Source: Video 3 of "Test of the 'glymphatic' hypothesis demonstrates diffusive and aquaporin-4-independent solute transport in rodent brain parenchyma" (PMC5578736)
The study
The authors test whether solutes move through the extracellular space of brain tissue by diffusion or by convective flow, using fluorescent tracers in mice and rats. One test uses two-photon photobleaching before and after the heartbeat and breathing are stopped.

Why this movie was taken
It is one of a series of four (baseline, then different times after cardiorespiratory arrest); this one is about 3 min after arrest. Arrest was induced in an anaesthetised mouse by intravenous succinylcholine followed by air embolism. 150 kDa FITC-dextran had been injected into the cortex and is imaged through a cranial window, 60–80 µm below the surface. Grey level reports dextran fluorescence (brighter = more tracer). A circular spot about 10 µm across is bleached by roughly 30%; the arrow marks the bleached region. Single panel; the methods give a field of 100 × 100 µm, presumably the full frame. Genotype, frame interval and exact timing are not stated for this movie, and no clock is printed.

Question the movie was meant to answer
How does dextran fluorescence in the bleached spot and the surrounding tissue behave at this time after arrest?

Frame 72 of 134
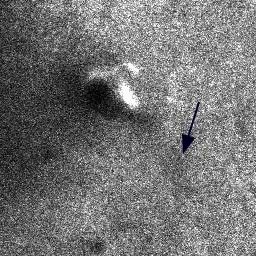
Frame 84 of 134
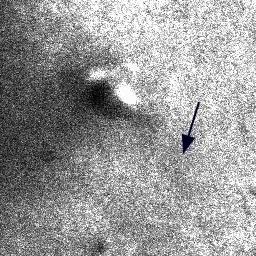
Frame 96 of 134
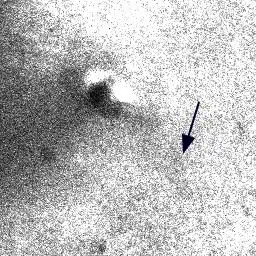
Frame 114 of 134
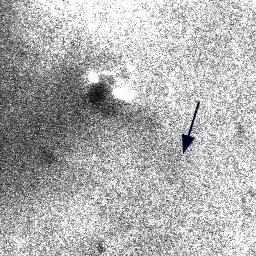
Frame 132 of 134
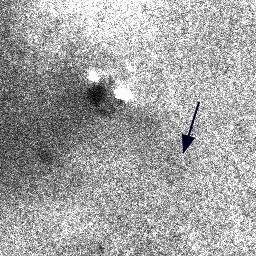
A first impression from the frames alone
Tracer-free vessel core shrinks, becomes round and does not reopen. Seen: the dark core narrows from about 11 to 7 µm during the surge, becomes rounder and stays small while tissue fluorescence partly falls. Brightness bleeding inward should partly relax as the signal declines, so persistence argues against saturation as the only cause. Known: vessel constriction during ischaemic spreading depolarisation is reported in other work. Inference: constriction, squeezing by swollen perivascular cells of a vessel that has lost its pressure, or a lasting move to another depth of a slanting vessel could all produce it.

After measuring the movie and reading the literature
Dark vessel core narrows modestly after cardiac arrest
In one vessel, about three minutes after the heart was stopped, the dark tracer-free core narrowed by 12-21% as tracer fluorescence surged and only partly widened again, but the tissue in view changed in the same frames, so true constriction of the vessel is untested.

What cannot be tested comes first. The finding is one vessel and one event. There is no plasma or wall label, no z-stack and no second vessel, so a narrower vessel cannot be told from a different section of the same vessel.

The movie shows cortex about three minutes after arrest. Dextran fills the extracellular space and gathers beside a dark profile, probably a penetrating vessel. As tissue fluorescence surges, the dark core narrows: mean diameter falls by 12-21% in 6 of 6 measurement settings. Earlier images brightened and clipped to match do not narrow at half contrast, nor does simple blur. The first reader's 11 to 7 µm is too large, because it includes a lightening shadow and a fading side branch. The core does not become rounder; at its narrowest it is more elongated.

"Does not reopen" holds only in part. At the end the core is 11-17% below its pre-surge size in 6 of 6 settings, and 8-12% below Video 2 in 5 of 6; the sixth shows 1%. In Video 4 the reduction is clear in 4 of 6 settings and absent within error at one. Width recovers partly; height does not. None of the other three movies shows a narrowing event, and they appear to follow the same vessel.

The cause is open. Texture away from the vessel changes in the very frames in which the core narrows, beyond what clipping gives. Distant landmarks fade and shifts are uneven. Swelling may therefore have moved or deformed a slanting vessel through the optical plane; I give this 45%. One comparison speaks against it: Video 2 differs as much in texture, yet its core is not narrow. Width also recovers a little while texture keeps changing. Constriction gets 35%. The size is comparable with arteriole constriction to 75% of baseline during spreading depolarisation in perfused mouse cortex, and labelled lumens shrink there too. Squeezing and shadow effects get about 10% each.

The paper attributes this period to swelling from anoxic depolarisation. Passages read do not mention vessel calibre. Figure 4A displays the altered vessel at four minutes without comment; Figure 3 and its three supplements concern photobleaching itself.

What is left as new is small: a single unlabelled vessel that may narrow without blood flow and not fully reopen by four minutes. It is a modest, real image change with an ordinary geometric explanation about as likely as constriction.

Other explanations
1. Vessel constriction at depolarisation, about 35%. For: timing; stable core in Video 2 after arrest; size comparable with published arteriole constriction to 75% of baseline diameter; the Video 2 texture comparison above. Against: no lumen label; mostly left and upper edges move; simultaneous tissue change; Video 4 not distinguishable from pre-surge at 70% far contrast.
2. Passive squeezing of an unpressurised vessel by swollen tissue or endfeet, about 10%. For: no blood pressure; Video 4 bright lobes smaller (84-104 v 217 px). Against: lobe area is near its largest at the narrowest point (796 px), though clipped and brightness-dependent.
3. Shadow and out-of-focus light as main cause, about 10%. For: core lies at the edge of a shadow that lightens (ratio 0.48 to 0.58, then 0.66-0.69 in Video 4); core floor rises 11 to 26 grey levels; left edge moves most. Against: ratio is still 0.48 at peak narrowing; gain and halo simulations do not shrink the core. It explains much of the first reader's larger figure.
4. Saturation alone: not supported by the null tests at half contrast.

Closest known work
Nearest opened: PMC8037646 (opened): two-photon in anaesthetised mice, KCl-evoked spreading depolarisation; penetrating arterioles constrict to 75% of baseline diameter, dilate, then recover. PMC6594042 (opened): labelled lumen area falls 61% in wild type with endfoot swelling, then dilation. Same: depolarisation-linked narrowing in shallow cortex. Differs: perfused brain, direct diameter or lumen measurement, full reopening.
PMC12175363 (opened, 26) and PMC11163777 (opened, 32): reviews describing Mestre 2020, focal ischaemia, constriction with enlarged perivascular space; primary paper unreadable (25). PMC9259543 (opened, 31): review, constriction in injured tissue and terminal depolarisation after cardiac arrest. Du 2022 seen only as a reference (17).
Left as new: at most, one unlabelled vessel narrowing without flow after circulatory arrest, with incomplete reopening by 4 min.

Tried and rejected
Bright-reference area (257 to 82 µm²): follows shadow and side branch, not calibre. Steepest right edge (121 to 110 px): clipping alone moves it to 113-118. Bright-lobe area as perivascular volume: clipped. Gain-map null at sigma 6: undefined values; sigma 10 and 20 used. Null widths were tested at half contrast with both references, not at 30% or 70% for reporting here. Video 1 as calibre baseline: vessel elsewhere in frame; its contour panel in a check is invalid. Texture match as proof of a plane shift: rejected, because cell swelling in the same plane would also lower it, and Video 2 shows similar mismatch without narrowing.

